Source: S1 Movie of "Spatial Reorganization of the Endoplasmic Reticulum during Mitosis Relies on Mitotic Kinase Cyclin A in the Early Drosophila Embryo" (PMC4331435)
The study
The authors film the endoplasmic reticulum (ER) in living early Drosophila embryos and test whether and how the cell cycle machinery, including the mitotic cyclins, controls its organisation. At this syncytial blastoderm stage the nuclei share one cytoplasm and divide rapidly and synchronously just beneath the plasma membrane.

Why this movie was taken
It is the wild-type description, with no inhibitor, RNAi or protein injected, against which treated embryos are compared. The embryo expresses Pdi-GFP (green, protein disulfide isomerase, a protein inside the ER) and His2Av-RFP (red, a histone that marks DNA). It is a single panel with both colours merged, showing a field of nuclei by live confocal microscopy in a single optical plane. The caption says it was imaged during nuclear cycles 10 and 11. Frames are 10 s apart, 160 in all (about 26 min), played at 14 frames per second. There is no printed clock or scale bar, and the scale is not stated for the movie.

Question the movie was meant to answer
How do the distribution and form of the ER change, if at all, over the nuclear division cycle, and how does any change relate in time to what the chromosomes do?

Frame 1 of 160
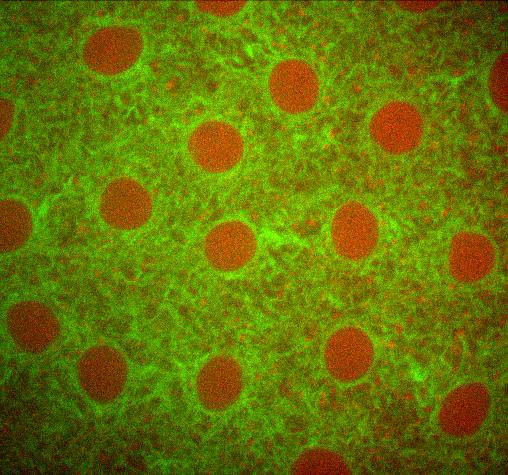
The embryo is a syncytium: its nuclei share one cytoplasm and one continuous ER, whose membrane also forms the nuclear envelope. In these early cycles the nuclei alternate directly between S phase and mitosis, without gap phases, as maternal cyclins bound to Cdk1 rise and fall in activity. In Drosophila the envelope stays largely in place around the spindle while its pores open, so ER membranes can gather there and be shared between daughters. The experiment asks whether the ER reorganises with this cycle, and His2Av-RFP supplies the chromosome clock against which Pdi-GFP in the ER lumen can be timed.

The field is in interphase, presumably of cycle 10, as the nuclei are widely spaced. Each nucleus is round or oval and evenly filled with His2Av, so its chromatin is decondensed, and it lacks Pdi, so no ER membrane lies inside it; a lumenal marker cannot say whether the pores are shut. The ER spreads through the whole cytoplasm as a fine, irregular meshwork, with only a modest rim around each nucleus and a few denser patches or strands between nuclei. It has not yet concentrated around the nuclei. The small His2Av-positive specks in the cytoplasm are probably lipid droplets, which store maternal H2Av in these embryos (PMC6089599), though yolk autofluorescence could contribute.

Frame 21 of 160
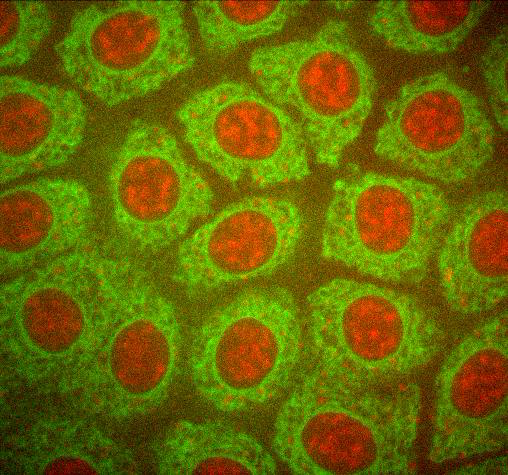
The nuclei are entering mitosis, and the shared ER is partitioning into a separate territory around each one. For roughly the first 80 s, the nuclei enlarge in section while their chromatin stays even and the ER remains continuous. His2Av texture begins to rise at about 90–110 s, faintly at first, and ER-poor lanes follow at about 110–130 s; within another 70–80 s the lanes are broad and the chromatin is distinctly clumped, as in prophase. Chromatin change thus starts together with the lanes or slightly ahead, so ER clearance does not lead it here. The nuclei still joined by ER, in one corner of the field, have smoother chromatin too, although their texture also began to rise well before lanes opened near them.

Pdi stays out of the nuclei, so no ER membrane has entered them, and the nuclear rim rises only modestly. Rising cyclin–Cdk1 activity probably drives the condensation. The lanes may have a separate cause, such as the cortex bulging over each nucleus, or ER being drawn along centrosomal microtubules, neither of which is labelled. A small focal shift could exaggerate the lanes in this single plane, but would not explain the chromatin clumping.

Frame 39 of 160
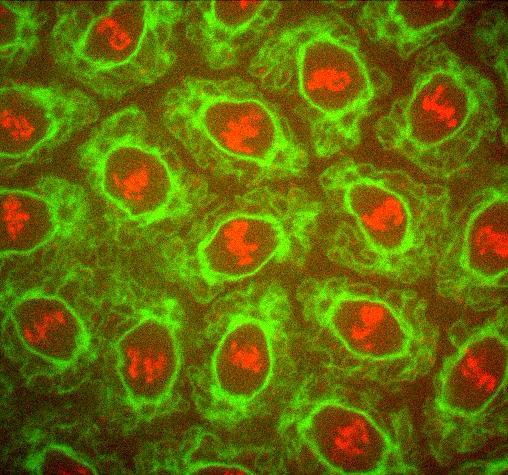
The nuclei pass from prophase into prometaphase or early metaphase, and ER gathers into a thick envelope around each forming spindle. Over the first 60 s His2Av resolves into condensed clumps while the Pdi rim sharpens. By about 90 s the chromosomes have drawn together, and many envelopes are dented, some on opposite sides of the chromosome mass. In Drosophila, centrosomal microtubules push in and open the envelope at such sites, which is probably happening here.

In the last minute the dents round out and many envelopes become lemon-shaped. Pdi concentrates most at the tips, often where dents had been, which supports the suggested microtubule link. The outlying meshwork thins into curved strands, so ER is probably being redistributed inward. Pdi still outlines the spindle region, although the loss of diffuse nuclear His2Av fits both condensation and pore opening. ER gathering thus continues through chromosome congression and precedes anaphase: no sister sets have separated.

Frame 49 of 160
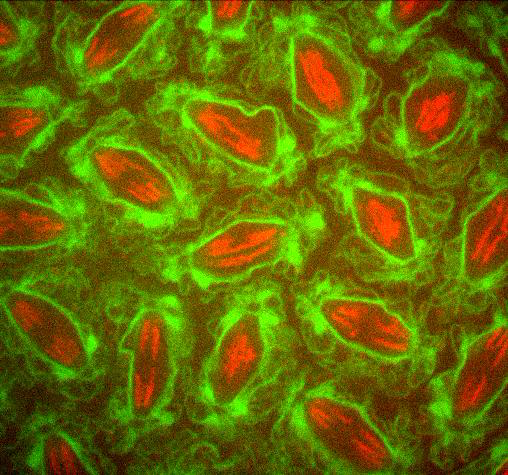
The nuclei move through metaphase into anaphase, and the ER stays gathered around the spindles as sister chromatids part. For about 70 s the chromosomes stay massed mid-spindle while the envelopes become more angular and Pdi builds at their tips. His2Av then stretches along the long axis, first in a few nuclei, and within another 20 s most have two sets pulling apart with trailing arms. A few still hold a compact mass, so synchrony is only approximate. The sets move toward the Pdi-rich tips, confirming these as spindle poles.

Separase has presumably cut cohesin after APC/C activation, as cyclin destruction begins. Yet polar ER is now densest, in bright patches, so anaphase onset does not immediately disperse it; microtubules probably retain it there. The flanks thin to a sharp line still enclosing the spindle. Many envelopes lengthen and narrow, and a few flanks buckle, perhaps because membrane becomes slack as the shape changes.

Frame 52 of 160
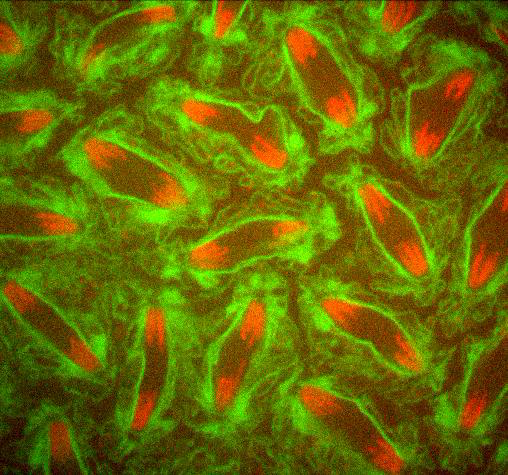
All the spindles with both ends in view have now completed the main chromatid separation, and their ER envelopes are stretching with them. Nuclei that still held a compact His2Av mass 30 s ago split within 10–20 s, so those laggards trailed only slightly. In each spindle the two sets now lie against the polar ER, leaving a chromatin-free midzone. Several envelopes also lengthen and narrow, which fits spindle elongation (anaphase B) adding to chromosome-to-pole movement.

Pdi remains excluded from the midzone and its flanking line persists, so the sides have not fragmented or collapsed inward. One flank's buckle sharpens into a notch while another's smooths out, so buckling is probably a passive response to changing shape.

The ER begins to loosen: many polar patches soften, and fine meshwork fills more of the surrounding cytoplasm, though some lanes remain. Falling cyclin–Cdk1 activity may be releasing it, but slight focal change could contribute. Any release lags chromatid separation.

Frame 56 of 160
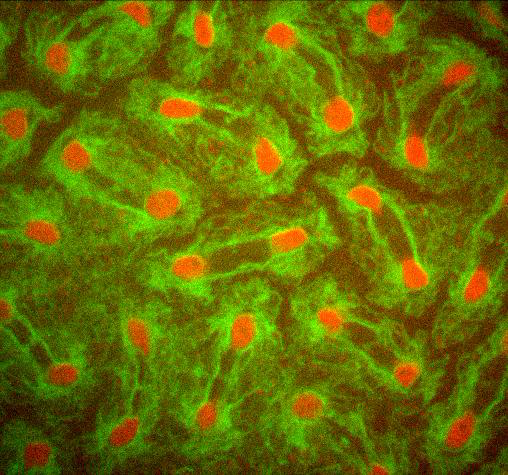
The nuclei enter telophase, and each spindle envelope is being remodelled into two daughter envelopes. Within about 20 s the trailing chromosome arms draw in, and by 40 s His2Av forms compact, smooth oval masses. Sister spacing grows by about a tenth and peaks at 30–40 s, so spindle elongation continues and then stops.

The old envelope draws in behind the chromatin, unevenly between spindles. Many flanks are now thin, wavy paired strands, while a central spindle still encloses a broad Pdi-free midzone. In two spindles on the left, by contrast, the flanks soften and Pdi haze covers the midzone within about 20–40 s, either because ER is entering it or because the plane grazes the envelope above or below. Pdi now lines the inner face of several daughters, suggesting that membrane is sealing them off from the midzone, which central-spindle microtubules (unlabelled) probably still occupy.

The bright polar ER patches fade over 20–30 s into a softer, finer meshwork around each daughter. This occurs across the field, strengthening the case for real release over focal change, and fits falling cyclin–Cdk1 activity. Lanes persist between many neighbouring territories, so polar ER disperses before the territories fully merge.

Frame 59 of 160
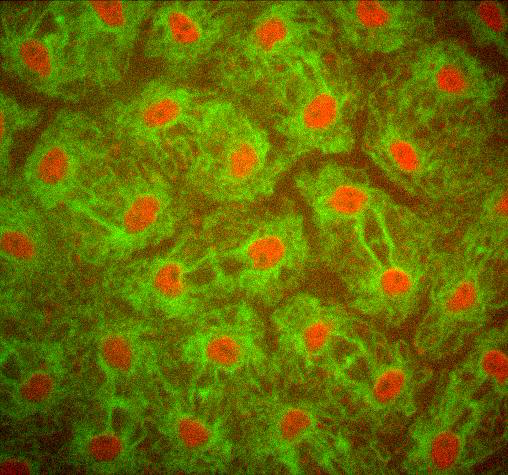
The daughter nuclei are re-forming as the old spindle envelope between sisters breaks up. Over 30 s many His2Av masses become larger, dimmer and more mottled, so chromatin is beginning to decondense, and the nuclei are probably importing protein through new pores. Small His2Av-poor pockets inside some may be gaps between chromosome sets that have not fully merged. Pdi signal overlying the chromatin, which was raised while the compact masses sat among polar ER, now falls back, leaving ER close around most daughters.

Sister spacing is now nearly constant or slightly shorter, so the spindle elongation noted earlier has ended. In the spindle with the broad midzone, Pdi strands cross within 10 s, then thicken while its flanks fragment, leaving separate ER-poor pockets. Another pair forms an H-shaped bridge, while one keeps long paired strands. Central-spindle disassembly probably lets ER in, though single-plane imaging cannot exclude membrane crossing above or below.

Lanes persist between many territories, so ER is reclaiming the midzone before neighbouring territories fully rejoin.

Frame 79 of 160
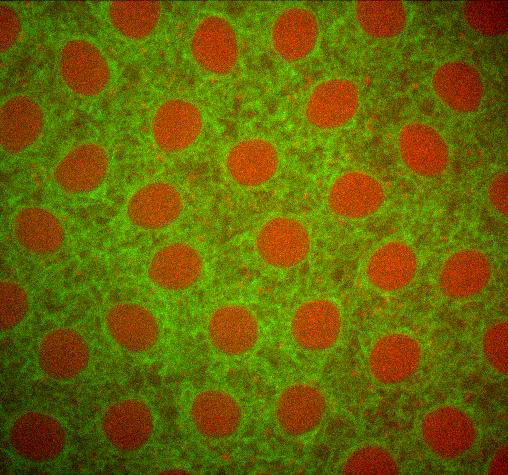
The embryo returns to interphase, presumably of cycle 11: the daughter nuclei rebuild and the ER rejoins into one network. His2Av still shows small pockets at 30 s but is nearly even by 70–100 s, so the chromatin has decondensed. The nuclei round up and become about half again as wide over 200 s, with Pdi excluded throughout. This fits protein import across sealed envelopes, probably with ER supplying membrane. S phase probably begins during this growth, though no replication marker is present.

The lanes between territories narrow within 30 s and have almost gone by 70 s. At that point a few midzone remnants persist as shortened loops and bright clumps, so rejoining overlaps with midzone clearance rather than strictly following it. These remnants fade over the next 30–100 s, leaving a fine meshwork and a modest nuclear rim, much as before mitosis. ER gathering is therefore reversible, consistent with low cyclin–Cdk1 activity, although flattening of the surface may help close the lanes.

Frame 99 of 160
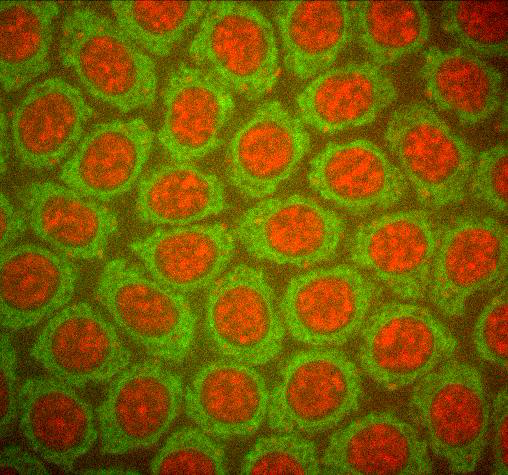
The embryo enters its next mitosis, presumably that of cycle 11, and the continuous ER again divides into one territory per nucleus. ER-poor lanes appear within 30 s near the edges of the field, run between most nuclei by 70 s and separate nearly all of them by 100 s. His2Av texture starts to rise at about 30–50 s, too faintly to notice at first; it is visibly mottled by about 110–130 s and distinctly clumped by 170–200 s, as in prophase. The two changes therefore begin together within a few frames, but the lanes finish opening roughly a minute before the chromatin has clumped. In the previous cycle chromatin texture was slightly ahead, so neither order holds consistently and neither event looks like the trigger of the other.

The nuclei enlarge modestly and still lack Pdi, so no ER has entered them. Lanes open unevenly across the field while chromatin texture rises almost evenly, which suggests that the lanes depend partly on something local, such as embryo curvature or the cortex bulging over each nucleus. Several territories taper at opposite ends, perhaps along microtubules from separated centrosomes.

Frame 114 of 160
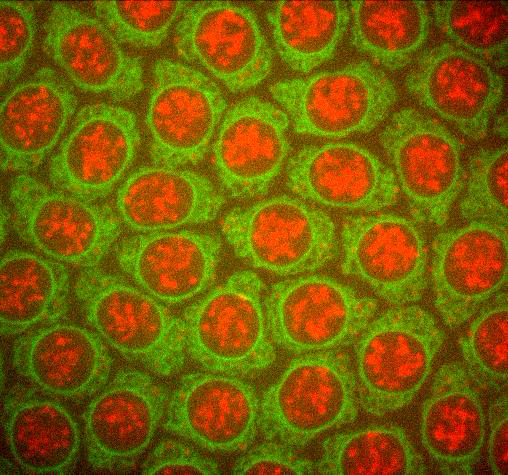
The nuclei progress through late prophase, and ER now builds at the nuclear envelope within territories that were already separate. His2Av resolves gradually into coarser, separated clumps, with clearer nucleoplasm between them by 120–150 s, as the chromosomes compact. The Pdi rim, steady for the first minute, begins to sharpen at about 60–100 s and is crisp around most nuclei by 150 s, when it is nearly twice as bright as the ER just outside; many nuclei also round up. Rim enrichment thus follows territory separation by over two minutes, suggesting two steps: ER clearing from between nuclei, then gathering at the envelope. The second step is the one that accompanies chromosome compaction, so it is the better candidate for a response to climbing Cdk1 activity.

Many territories remain drawn out on opposite sides of the nucleus, perhaps along centrosomal microtubules, but no paired envelope dents or congression are evident. Prophase is slower than in the previous cycle, when dents appeared about 90 s after distinct clumping; syncytial cycles are known to lengthen progressively.

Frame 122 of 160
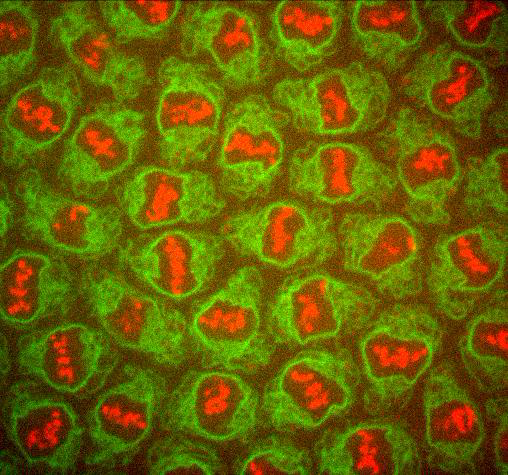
The nuclei pass from prophase through prometaphase, as spindle formation reshapes the ER-lined envelope. Envelopes stay round for 10 s, but many edge nuclei are dented by 30 s and almost all by 50–70 s, usually on opposite sides. Over the same period His2Av clumps gather into a band between the dents in most nuclei, so congression accompanies indentation. Diffuse nuclear His2Av also falls, which fits pore opening as well as condensation. No sisters have separated.

The dents generally face the drawn-out ends of each ER territory, so those ends foreshadowed the spindle axis. This strengthens the idea that centrosomal microtubules organised ER there before pushing into the envelope. ER stays thick outside the dents while the flanks form a thin, continuous line. The outer meshwork coarsens into curved strands, but polar ER has not reached its first-cycle peak.

A few nuclei right of centre lag by about 20 s in both envelope and chromosomes, so the edge-first pattern probably reflects a mitotic wave, not curvature alone.

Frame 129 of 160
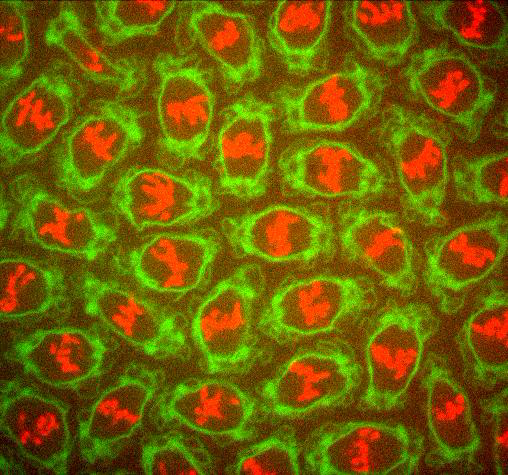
The nuclei move from prometaphase toward metaphase, and the ER collapses from a broad polar meshwork into a dense spindle envelope. The dents that flanked the chromosomes largely round out by 30 s, and by 50–70 s most envelopes are ovals or lemons, longest across the chromosome band. The Pdi-free space has thus expanded toward the poles, probably as spindle microtubules grow in and press outward where the centrosomes had pushed in.

Pdi sharpens into a thick rim and then builds into bright polar patches, while the outer meshwork thins to loops and strands. This suggests inward redistribution rather than new ER, and it happens within about a minute, too fast for much synthesis.

His2Av stays mid-spindle in irregular masses with protruding arms, some not tightly aligned, and no sisters have separated. Polar gathering again precedes anaphase. Unlike prophase, this step takes about as long as in the previous cycle, and the lagging nuclei have nearly caught up.

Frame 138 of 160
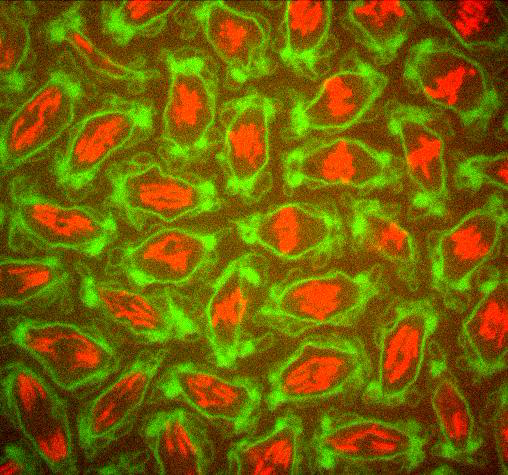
The nuclei complete metaphase and enter anaphase as a wave crossing the field, with the ER already gathered at the spindle poles. For about 50 s His2Av tightens into bands in many spindles. Sister sets begin to part in the lower-left corner nucleus at about 60 s and are well separated there by 80 s. By 90 s much of the lower-left half shows streaked, parting chromatids, while many nuclei toward the opposite corner keep compact masses. APC/C activation, and so securin and cyclin destruction, probably spreads through the shared cytoplasm; in other work, Cdk1 activity waves time these mitoses.

The wave provides an internal control: nuclei still in metaphase carry polar Pdi patches as bright as those of many neighbours in anaphase. Polar ER therefore peaks without chromatid separation, and anaphase onset does not at once release it. The envelopes become angular and many narrow, their flanks still enclosing the spindle.

The previous anaphase ran roughly the same way, with upper-right nuclei last, though within about 20 s. The upper-right region was also where lanes opened earliest, so the order of lane opening does not predict the order of anaphase.

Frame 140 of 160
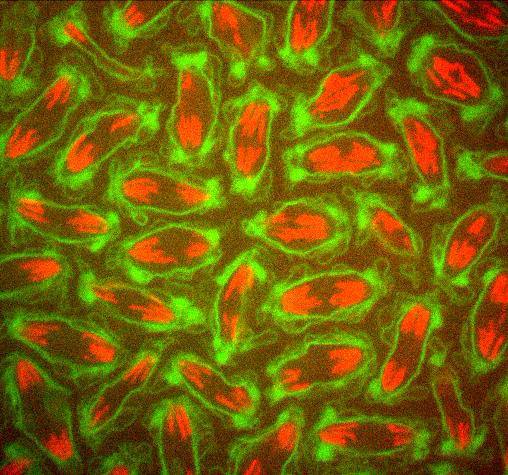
Anaphase sweeps across the rest of the field in about 20 s, and the spindle envelopes narrow and stretch around the parting chromatids. Nuclei toward the upper-right corner still hold compact His2Av masses at 10 s, but are streaked or splitting by 20 s, about 40–50 s after the first corner nucleus at the opposite side. Across the middle, sister sets go from touching to separated by a chromatin-free midzone in 10–20 s. This abrupt split fits cohesin cleavage by separase as the APC/C wave arrives, followed by pulling along shortening kinetochore microtubules.

Pdi remains bright at most poles. The polar patches in a few of the leading, lower-left spindles are beginning to soften, but overall polar Pdi has fallen only a few percent anywhere in the field, so whether release will follow the anaphase wave cannot yet be judged, and focal differences could contribute. Flanks still enclose the spindles; some become wavy or notched over the midzone, again suggesting passive buckling.

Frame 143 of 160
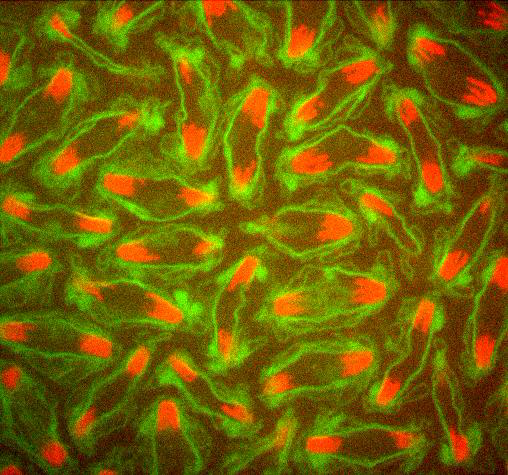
The embryo completes chromatid separation across the field, and ER now leaves the poles, a little after each spindle's anaphase. The last-dividing upper-right nuclei go from streaked or splitting His2Av to two well-separated sets within 20–30 s; their sets still trail finger-like arms, whereas many lower-left sets have drawn into compact, smoother masses. Many envelopes lengthen and narrow as the sets move outward, fitting spindle elongation, and their flanks become wavy.

Polar Pdi patches soften within 30 s into fine meshwork that spreads around and between spindles. The upper-right region is the last to lose them, but by only about 10–15 s, a much narrower spread than that of anaphase, and from spindle to spindle the two times match poorly; one bright patch persists left of centre. Release therefore lags chromatid separation, but is only loosely tied to each spindle's own anaphase. Falling cyclin–Cdk1 activity remains a likely cause: in other Drosophila cells B-type cyclins are still being destroyed during anaphase (PMC6706241).

Faint Pdi haze also appears over some midzones while their flanks remain. It may be ER entering, or envelope above or below grazing the optical plane as spindles narrow or tilt; one central spindle loses a sister set from the plane.

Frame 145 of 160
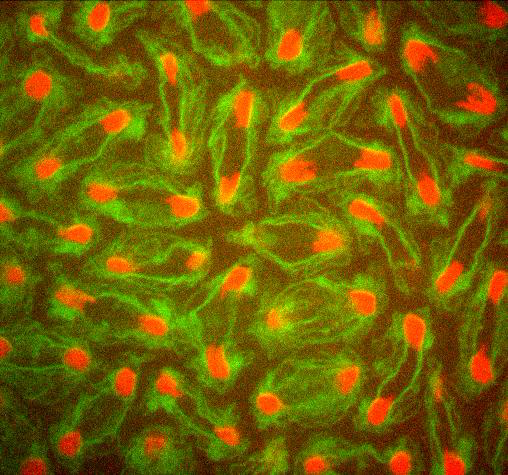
The embryo moves from anaphase into telophase, and polar ER is now released across nearly the whole field. Over 20 s most His2Av masses pull in their trailing arms and become smooth ovals, led by the lower-left nuclei. The upper-right pair still has finger-like arms, yet Pdi is softening around it too, so release does not need the arms to finish retracting. The bright patch left of centre also fades within 20 s. Release thus spreads through the field in a shorter time than anaphase took, as if the late spindles lost their polar ER sooner after splitting. Falling Cdk1 activity in the shared cytoplasm probably loosens ER from the poles; slight defocus could add to the softening, but not to arm retraction.

Most sister pairs separate by about another tenth as their flanks thin or waver, consistent with anaphase B. Left of centre, one flank folds inward near a daughter, probably beginning to enclose its inner face. Fine Pdi strands now cross some midzones, though envelope grazing the plane remains possible. Lanes persist between territories, as in the previous telophase.

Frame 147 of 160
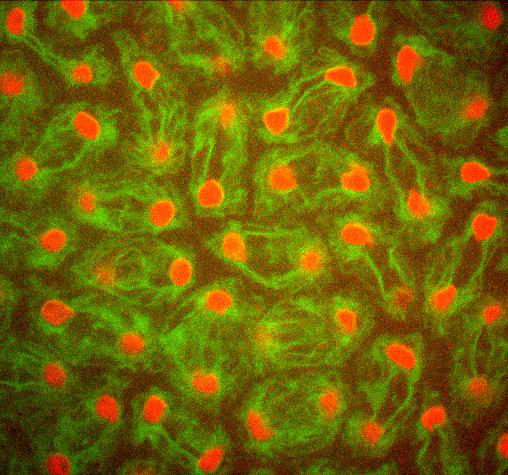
The nuclei pass into telophase across the field, and ER starts to reoccupy the spindle midzones. Within 20 s nearly all in-plane His2Av masses become compact and rounded; even the late upper-right pair loses its finger-like arms, leaving one smooth wedge and a dimmer sister. Sister spacing is now steady or slightly shorter in most pairs, so anaphase B has essentially ended.

In the broad spindle left of centre, Pdi loops and strands develop between the sisters as the sharp lower flank breaks into softer meshwork. Several wide midzones nearby also hold fine meshwork, while narrower spindles to the right keep paired flanks around a clearer gap. Midzone entry therefore varies between spindles, perhaps with central-spindle disassembly. The simultaneous flank loss favours true ER entry, although some dimming sisters show that spindles are tilting or shifting in depth.

Polar ER stays dispersed, but lanes still separate many territories: release precedes rejoining, as in the previous cycle.

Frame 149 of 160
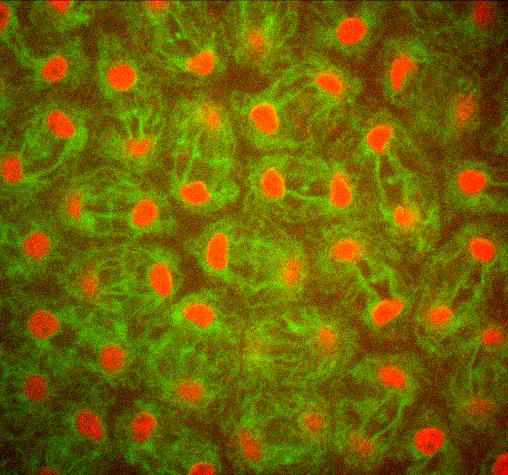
The daughter nuclei start re-forming as ER moves further into the spindle midzones. Within 20 s many His2Av masses broaden, some across the old spindle axis, and several lower-left ones look larger and mottled, so chromatin is probably beginning to decondense there first, in the order of the anaphase wave.

The broad spindle left of centre loses its long flanks within 20 s, while finer Pdi meshwork occupies its midzone. Elsewhere a strand now links sisters directly, and another pair gains a cross-link between its flanks, as in the H-shaped bridge of the previous cycle. Variable midzone entry thus recurs, probably reflecting uneven central-spindle disassembly. Most sister pairs draw closer, typically by just under a tenth, as if the spindles no longer hold them apart.

Neighbouring nuclei also shift unequally, suggesting cortical flow; in other work, cortical contractions drive flows that move nuclei in these embryos (PMC10645513). Tilt or depth changes could contribute. Lanes soften in places but mostly persist, so territories have not rejoined.

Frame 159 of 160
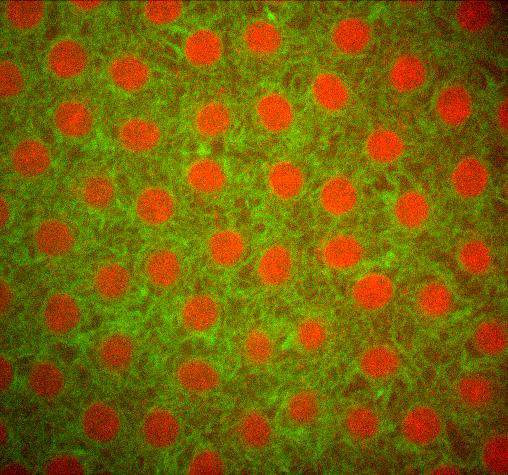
The embryo returns to interphase, presumably of cycle 12, as the nuclei rebuild and the ER rejoins into one network. Lanes between territories narrow within 20–30 s and are nearly gone by 50 s. Midzone ER outlasts them in places: one right-hand pair keeps strands or a loop for about 80 s, and faint traces remain at 100 s, repeating the overlap between rejoining and midzone clearance. By 100 s the ER is a fine, irregular meshwork with little perinuclear enrichment, so both cycles end in the same interphase form, consistent with low cyclin–Cdk1 activity.

His2Av becomes nearly even as compact ovals grow into broader, rounder nuclei, with left-hand nuclei ahead of those at right, so exit still follows the anaphase wave. Protein import probably drives the growth; dim sisters brightening partly reflects their return to the plane. Pdi remains excluded.

Most sister pairs draw about a tenth to a quarter closer, leaving them over a quarter nearer than at their telophase maximum. The telophase spindle probably stops holding them apart and the cortex begins re-spacing nuclei, though surface flattening could contribute.

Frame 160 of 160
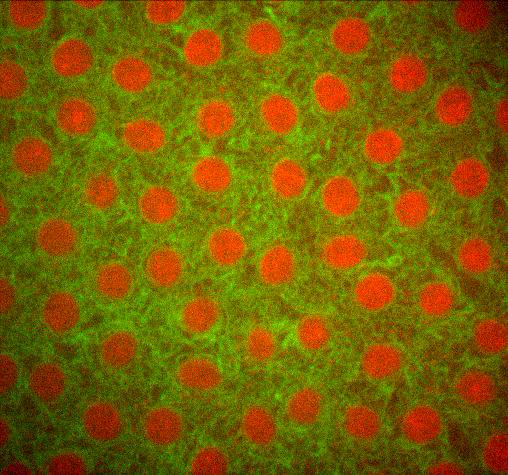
The embryo stays in early interphase, presumably of cycle 12, with nuclei still growing inside a continuous ER. In 10 s Pdi keeps the same fine, irregular meshwork with little perinuclear enrichment, and no lanes reopen. Some nuclei look slightly larger or rounder, including the smallest ones, which fits continued protein import, though a small depth change could contribute. Several nuclei left of centre shift together while those at right barely move, so the cortex is probably still relaxing after mitosis.

The movie ends having shown the same reversible sequence twice: ER clears from between nuclei at about the time chromatin first becomes textured, gathers at the envelope and then the poles before anaphase, and disperses only after sisters part. Because chromatid separation does not at once release the ER, the timing fits control by cyclin–Cdk1 activity, at least for the gathering and release. Without perturbation, however, this wild-type embryo shows correlation and order, not cause.

